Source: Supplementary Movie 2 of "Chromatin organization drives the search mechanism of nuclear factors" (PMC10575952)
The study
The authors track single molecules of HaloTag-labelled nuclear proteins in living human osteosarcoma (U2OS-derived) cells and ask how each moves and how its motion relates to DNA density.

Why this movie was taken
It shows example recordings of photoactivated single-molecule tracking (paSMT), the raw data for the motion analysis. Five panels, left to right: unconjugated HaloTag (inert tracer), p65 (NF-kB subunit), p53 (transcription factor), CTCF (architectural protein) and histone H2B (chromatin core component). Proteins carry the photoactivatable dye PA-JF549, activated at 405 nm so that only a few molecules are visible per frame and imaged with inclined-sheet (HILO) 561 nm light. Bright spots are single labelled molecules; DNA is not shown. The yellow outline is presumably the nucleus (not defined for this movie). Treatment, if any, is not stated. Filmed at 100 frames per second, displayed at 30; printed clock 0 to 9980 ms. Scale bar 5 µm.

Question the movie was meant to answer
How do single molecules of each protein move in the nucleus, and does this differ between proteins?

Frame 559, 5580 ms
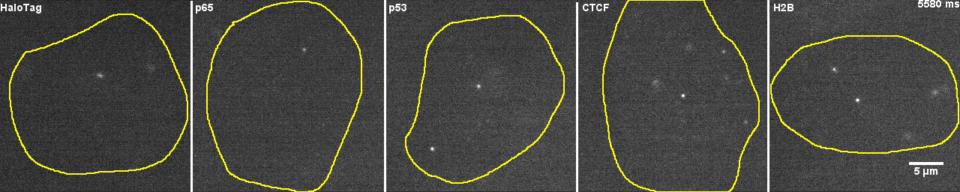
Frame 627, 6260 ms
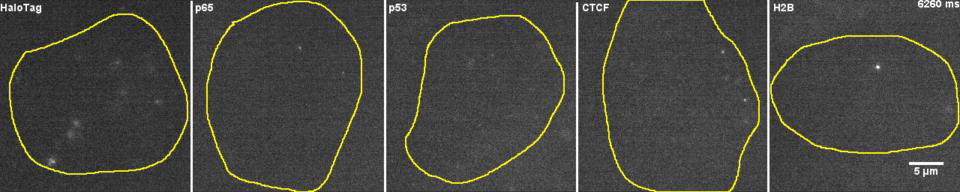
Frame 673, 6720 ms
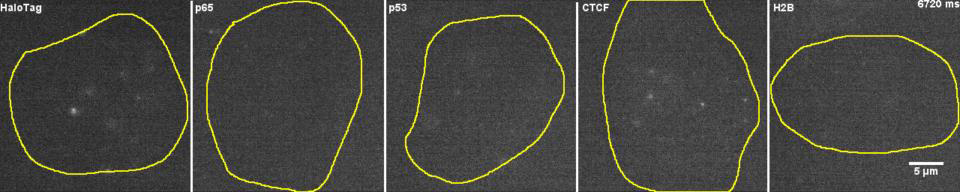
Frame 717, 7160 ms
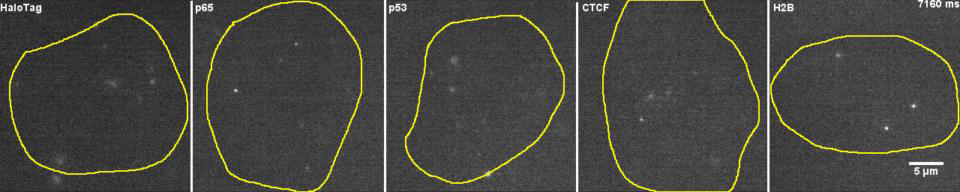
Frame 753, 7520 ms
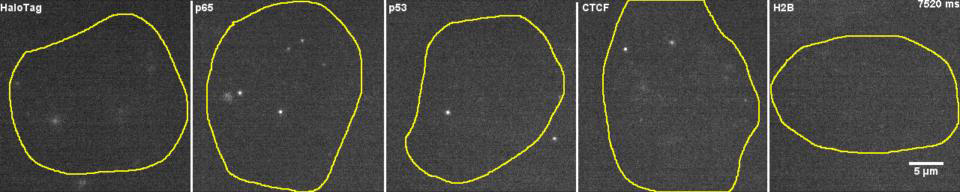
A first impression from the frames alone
A p65 hotspot of about 1 µm is visited again and again over about 3 s. Seen: p65 spots lie within roughly 1-1.5 µm of one interior place at 5580, 5980, 6260-6280, 6560, 7160, 7400, 7520, 7680, 8260-8300 and 8560 ms, read by eye to about half a micron. The notes treat 5880-6560 and 8100-8900 ms as two separate dwells, but the sheets show the place also lit in between. The positions scatter more than fixed CTCF does. Known: transcription factors can rebind within clusters of sites or local hubs, and dyes blink. Inference: this may be a micron-scale zone that retains or recaptures p65, not one anchored molecule. The summary's chance test shifted positions by only about a micron, which largely preserves a zone this wide, so it does not exclude such a zone. Blinking of one loosely held molecule, or locally better focus and illumination, remain possible.

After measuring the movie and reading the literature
P65 lingers in one spot: few molecules
In one nucleus a labelled p65 signal stays within about 0.85 µm of one place for 3.2 seconds, but it is nearly continuous and usually as bright as one molecule, so it looks like one to three slowly wandering, intermittently bound molecules and not a hotspot that many molecules keep visiting.

What cannot be tested comes first. This is one episode in one p65 nucleus. Identity across gaps needs the full-rate raw data and a blinking control, and cause needs a DNA image and a DNA-binding mutant.

The first reader saw p65 returning to one interior place for about 3 s. The signal is there. A strict fit finds an emitter, 95% of positions within 0.85 µm of the centre, in 84% of 160 decoded frames; the same place earlier gives 1-2% and other places at that time mostly 2-10%. So the listed visits are samples of an almost unbroken signal. The gallery shows a spot that sits, blurs, sharpens and moves on.

Sharp spots have the brightness of sharp p65 elsewhere (730 against 676), only two frames hold two detections within 1.2 µm, and about 0.2 unrelated tracks are expected there. One CTCF spot lasts 3.7 s and one fixed p65 spot 2.3 s, so dyes can survive. Other results count against a single molecule. Three of six gap jumps are larger than usual for their lag, although one follows a passing stray spot; flux is higher after frame 811; and flux rises with spot width, so it does not prove one emitter. I therefore settle on one to three molecules in succession.

A zone that captures many molecules is not supported. Distinct tracks are not concentrated beyond uniform (p = 0.28) or density-weighted (p = 0.40) placement. Pair excess at 0.3-1 µm is absent at 4-8 s lag, and the 2-4 s excess disappears when this episode is removed. The surrounding ring is ordinary. A small site that holds two or three molecules would escape these tests.

Is motion more confined than slow diffusion? The evidence is mixed. A step shuffle gives p = 0.03 at one bin width and 0.14 and 0.17 at two others. One return to within 0.09 µm after a 0.69-µm excursion has p = 0.01, but was chosen after the fact. The four other wandering dwells tested (one p65, two p53, one HaloTag) show no excess confinement. In Supplementary Movie 1 neither of two p65 stretches inspected wanders, and crowding prevents a fair test.

The source paper already plots p65 as 46% bound with a diffusing remainder (Supplementary Fig. 2c) and calls its search non-compact (Fig. 2c). Related low-mobility and binding states of p65 are published. What is left is one long example of a known behaviour. Seen: a nearly continuous, sub-micron, seconds-long occupancy. Untested: who the molecules are and what holds them.

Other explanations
Hub or zone that retains many p65 molecules (about 18%). For: 3 s of occupancy, three gap jumps and rising flux that suggest more than one molecule. Against: most distinct tracks per 0.75-µm disc in the p65 nucleus is 5, against 4.2 expected with uniform placement (p = 0.28) and 4.4 with density-weighted placement (p = 0.40); 0.3-1 µm pair correlation is 0.88-0.95 at 4-8 s lag, and its 2-4 s excess (1.77) becomes 0.94 without this episode; the 1.2-3 µm ring is not enriched (43% of places equal or higher). The scan counts fragments of at least 3 detections, so it has little power against a hub that holds two or three.
Confinement or recapture of one molecule beyond slow diffusion (about 25%; overlaps the best explanation). For: MSD flattens; step shuffle p = 0.03 at 100 ms; return to within 0.09 µm after the 0.69-µm excursion, p = 0.01 for random directions, a single event picked after the fact. Against: shuffle p = 0.14 and 0.17 at 200 and 400 ms; none of the three sub-intervals reaches 0.05; the other p65 dwell (0.48), two p53 dwells (0.18, 0.51) and one HaloTag dwell (0.45) show none.
Blinking of one fixed molecule (about 3%): pinned places differ by about 0.45 µm.
Locally better focus or light (about 5%): same place empty earlier. No illumination map.
Unrelated molecules by chance (about 4%).

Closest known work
Nearest opened: PMC10575952, the source: Supplementary Fig. 2c shows bound plus diffusing p65 as a population. Left as new: only one long example track.
PMC10954219 (opened at passages): TNF-activated RELA/p65 has two low-mobility states; within-track switching read there is for steroid receptors and H2B. Differs: chromatin-bound states.
PMC6353211 (opened at passages): p65-HaloTag, HILO, seconds-long trajectories, 95.7% short- and 4.3% long-lived binding. Differs: mobile tracks filtered out.
PMC4095940 (opened at passages): c-Myc slow state of 0.5 µm2/s; P-TEFb resamples its surroundings. Other proteins.
PMC4381973 (opened at passages): Sox2 local search and rebinding in enhancer clusters. Other factor.
PMC10721712 (opened at passages): CSL local exploration near a Notch target, 100-150 nm traps. Other factor and scale.
PMC9191726 (abstract opening only): RelA foci and super-enhancers in B cells.

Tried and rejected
Uniform and density-weighted scan of distinct tracks: no p65 excess. With longer gap closing the zone becomes one track, but that linking is permissive. In the same scan CTCF reaches p = 0.06 and 0.02 at two gap settings, and 0.87 at the third.
Pair correlation with and without the episode. Positive control: CTCF within 0.3 µm is 19-354 times random.
Step shuffle: not robust to bin width.
Equal flux in and out of focus as proof of one emitter: withdrawn as proof, given the width-flux correlation and higher late flux.
My earlier statement that no other p65 dwell exceeds about 1.4 s: wrong, a faint fixed p65 spot is detected over 2.3 s.
Approach and departure in the kymograph: only 6 and 1 detections in the zone before and after, so a lead only.
Supplementary Movie 1: too dense.
Limits: half the frames, compressed 8-bit video, no illumination map.

